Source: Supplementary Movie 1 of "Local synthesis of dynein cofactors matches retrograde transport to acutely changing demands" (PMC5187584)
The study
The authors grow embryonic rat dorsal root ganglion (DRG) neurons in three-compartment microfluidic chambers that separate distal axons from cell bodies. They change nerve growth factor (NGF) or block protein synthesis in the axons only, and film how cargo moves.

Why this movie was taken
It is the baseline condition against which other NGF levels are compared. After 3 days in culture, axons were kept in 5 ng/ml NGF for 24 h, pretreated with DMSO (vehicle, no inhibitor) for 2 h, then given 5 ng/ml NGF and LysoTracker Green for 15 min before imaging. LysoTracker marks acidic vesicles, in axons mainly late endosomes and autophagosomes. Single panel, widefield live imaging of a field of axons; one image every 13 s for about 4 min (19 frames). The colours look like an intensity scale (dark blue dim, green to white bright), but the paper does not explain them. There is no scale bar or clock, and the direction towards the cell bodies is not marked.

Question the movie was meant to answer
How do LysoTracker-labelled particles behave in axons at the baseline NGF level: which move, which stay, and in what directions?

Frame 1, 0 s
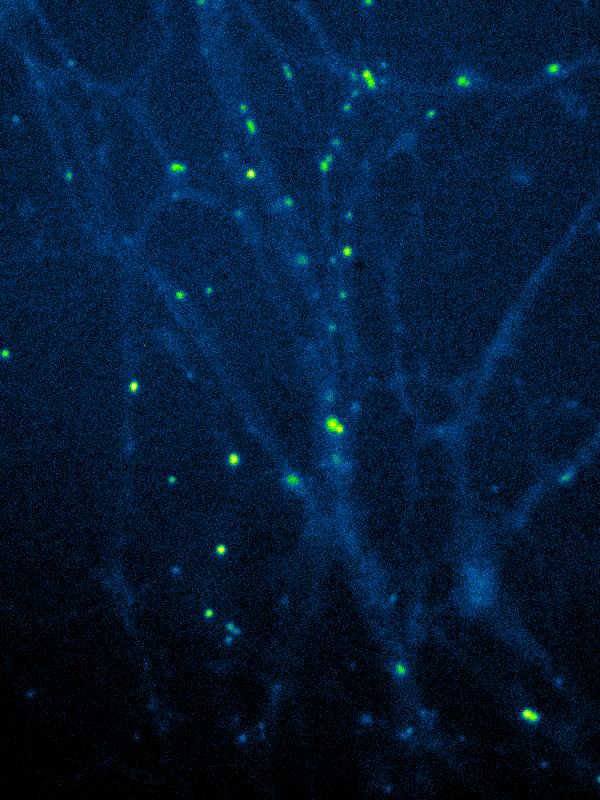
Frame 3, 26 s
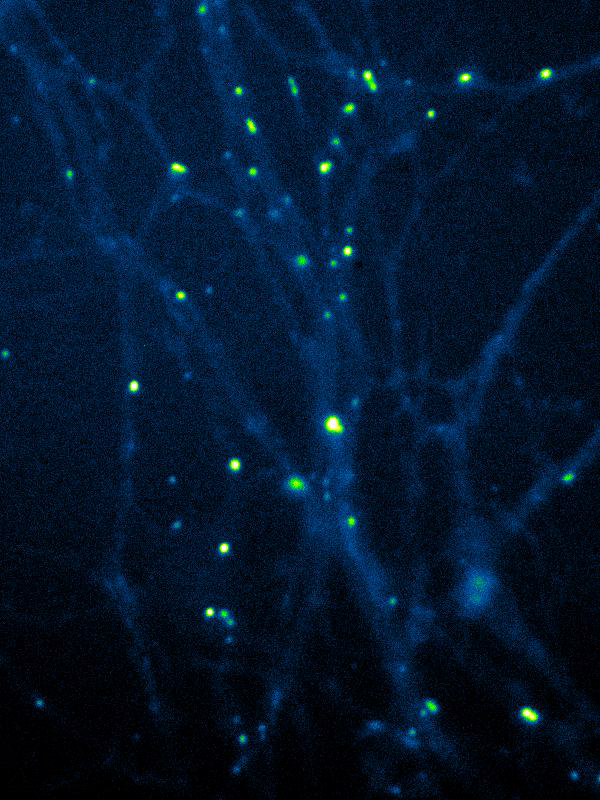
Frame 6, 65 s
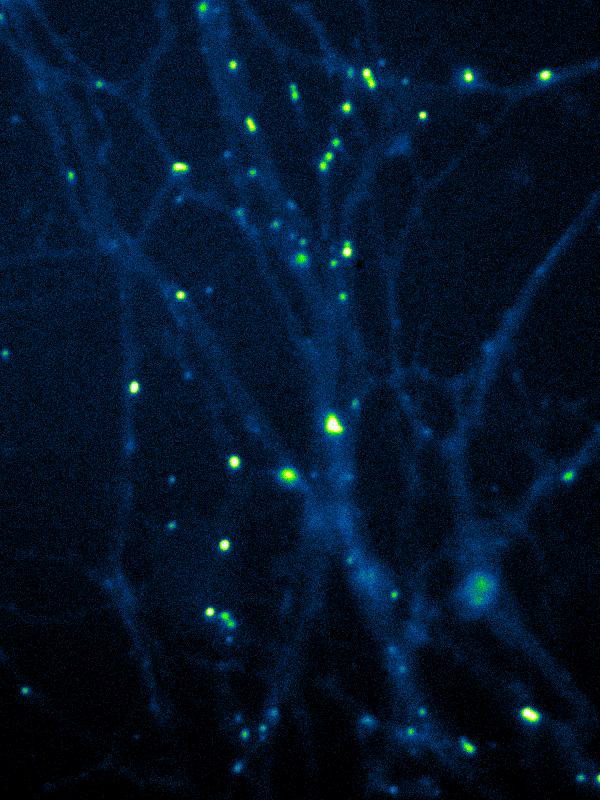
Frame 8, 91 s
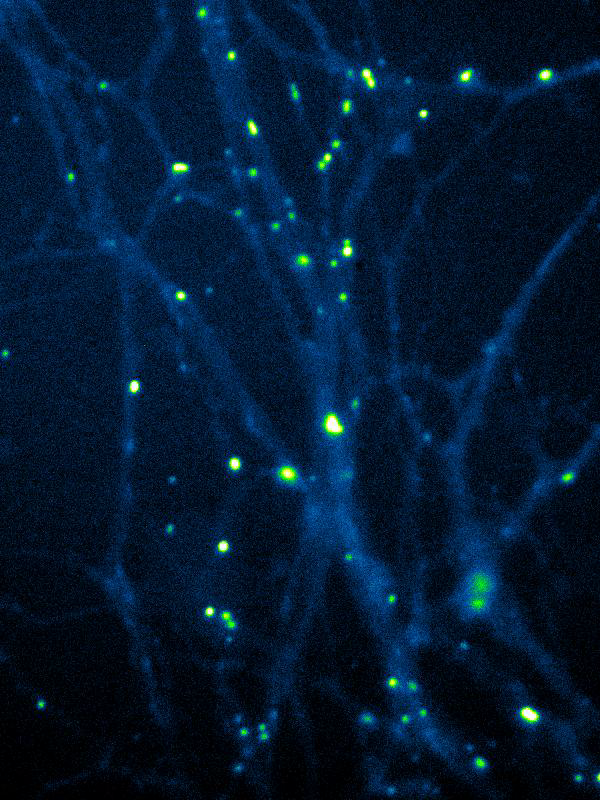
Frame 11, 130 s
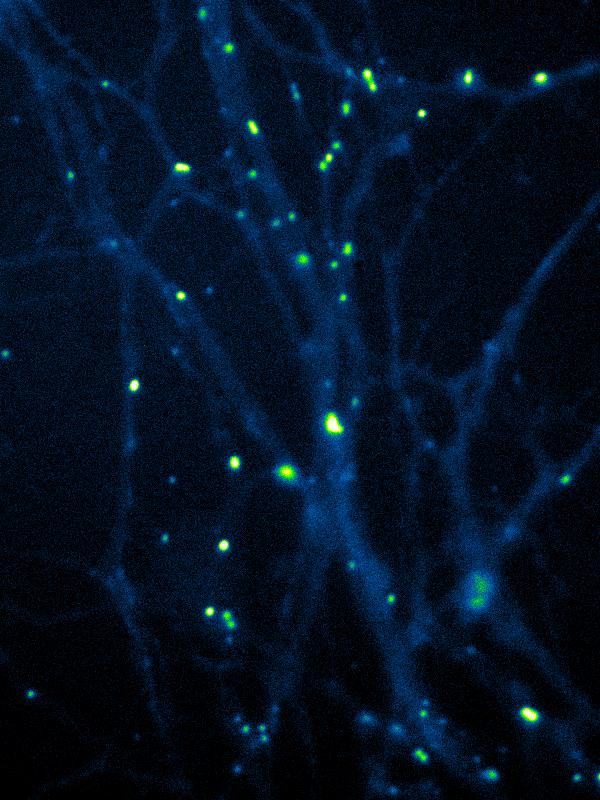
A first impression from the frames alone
An organelle steps between discrete resting places, reuses two of them, and looks sharper at one end of its path. Seen: the organelle is not simply parked until one late step. It shifts up-left by 13 s, goes back past its start by 26-39 s, and returns to about its first position by 52 s, where it stays until 143 s. It then rests near the 13 s position from 156 to 195 s and steps further the same way by 208 s, staying until 234 s. It is compact and bright at the up-left sites and blurred and dim at the down-right ones. Inference: reused stops suggest fixed docking or obstacle sites, such as microtubule ends, endoplasmic reticulum contacts or mitochondria, or balance points of an elastic tether. The brightness change most simply means the neurite is tilted in depth, but a change in acidity or volume linked to position is not excluded. The notes mention only the last step.

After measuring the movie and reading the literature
One organelle hops along a side nerve fibre
One acidic organelle in a side nerve fibre really does hop back and forth along a line and looks brighter and sharper at one end, but it returned to earlier places no more often than chance allows, and blur from a sloping fibre explains only part of the brightness change.

What could not be shown comes first. Depth was not measured, no markers of microtubules, ER or mitochondria are present, and the dye reports one wavelength. Cause is therefore inferred throughout, from one organelle in one movie.

Axonal late endosomes and autophagosomes often run, pause and reverse (established knowledge; similar motion from purified motors, PMC10662051 abstract). The first reader asked whether this organelle reuses fixed stops and changes appearance with place.

The movement is real. The organelle slides along one line: up-left, 18 px down-right, back to a middle zone for about 90 s, then up-left in two further steps. The neurite and field shift far less, and static spots scatter by half a pixel. But the zones are loose. It wanders over 5 px in the middle zone and slides back 4 px at the end.

Discrete stops are not supported. Random walks from the same steps look as clustered in 6-11% of cases; an autoregressive null gives 1%, with the number of zones picked afterwards. A simulated four-site trace is five to eight times tighter. The organelle made 3 returns, where shuffled steps give about 4.5.

Appearance does follow position: about 3.5 times brighter up-left and wider down-right, with time adding nothing. A sloping neurite would do this in widefield, and the signal deficit shrinks as the measuring circle grows, as expected if light is spread into a halo. The direct test went partly against me, however. Blurring the sharp image to the far-end width leaves a peak of 75, while the gain-corrected far-end peaks are 33-41, and a 1.9-fold deficit remains at 15 px. Two frames 1.2 px apart also differ twofold in peak. Changing display scaling, clipped halo or a real dye change could supply the rest. The neurite's own width was too noisy to decide. I hold tilt as the main cause at about 60%.

Automatic tracking gives candidate back-and-forth tracks in 3 of 3 other movies opened, some doubtful on viewing. None listed there paired strong brightness with opposite width dependence.

The source paper counts a small bidirectional class in Figures 1, 4 and 7, and the kymographs in Figures 1 and 4 show wiggles, without discussing repeated stops. Repeated pausing at microtubule ends is published in worm axons (PMC7873188), pausing on mitochondria in frog axons and stalling at actin in dendrites.

Verdict: real but ordinary bidirectional movement. The brightness gradient is partly defocus and partly unexplained; fixed stops would need many organelles and faster z-stacks.

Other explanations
1. Fixed docking or obstacle sites (microtubule ends, ER, mitochondria, actin): about 12%. For: autoregressive null p = 0.01. Against: p = 0.06 and 0.11 under step nulls, 3 returns against 4.5 expected, 5 px wobble. Needs markers and many organelles passing the same places; cannot be run here.

2. Real change in acidity, dye content or volume adding to blur: about 20% as a contributor. For: simple blur falls short, and a 1.9-fold signal difference remains at 15 px radius. Against: width changes too, the display scaling changes between frames, and neighbouring spots can contaminate large apertures. Needs a ratiometric reporter.

3. Elastic tether with one balance point: about 5%. Against: it leaves the main stop by about 20 px at the end.

4. Drift, neurite movement or stage focus: below 3% for the steps. A nearby spot keeps a steady width.

5. Exchange of organelles: about 5%. One object per frame in the corridor, but 13 s sampling cannot exclude it across the largest jumps.

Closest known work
Nearest: PMC7873188 (opened, passages). Vesicles in C. elegans axons pause repeatedly at the same places, taken as microtubule ends, and a small fraction reverse there. Same: pauses at fixed places and reversals. Differs: sites defined by at least 10 traversing and 5 pausing vesicles; synaptic vesicle precursors in worms.

PMC6333918 (opened, passages): Rab7a late endosomes in frog retinal axons often pause on mitochondria, for over 2 min; static or oscillatory motion prevails for RNA granules on Rab5a or Rab7a endosomes. Differs: no repeat-stop analysis of one organelle in the passages read.

PMC6669925 (opened, passages): lysosomes stall at actin patches in dendrites. Differs: dendrites, with markers.

PMC10645962 (opened, passages): label-free cargo pauses and turns around. Differs: 0.02 s sampling, interferometric imaging.

PMC10662051 (abstract only): purified dynein and kinesin on vesicles give runs, pauses and reversals without regulators.

Left as new: nothing supported. Only the untested idea that dye signal changes with place.

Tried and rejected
Two wrong candidate objects. Drift, neurite movement and nearby focus change as causes of the steps. Time instead of position for brightening. Pure defocus as a full explanation of dimming: rejected by the blur test. Neurite ridge width as a test of tilt: inconclusive. Local registration of the lower-right box failed because moving spots dominate it. A blurred second organelle further down the line was considered support for tilt, but its width fits range from 3.4 to 7.3 px and it may simply be larger. Movies s6-s8 were not opened.

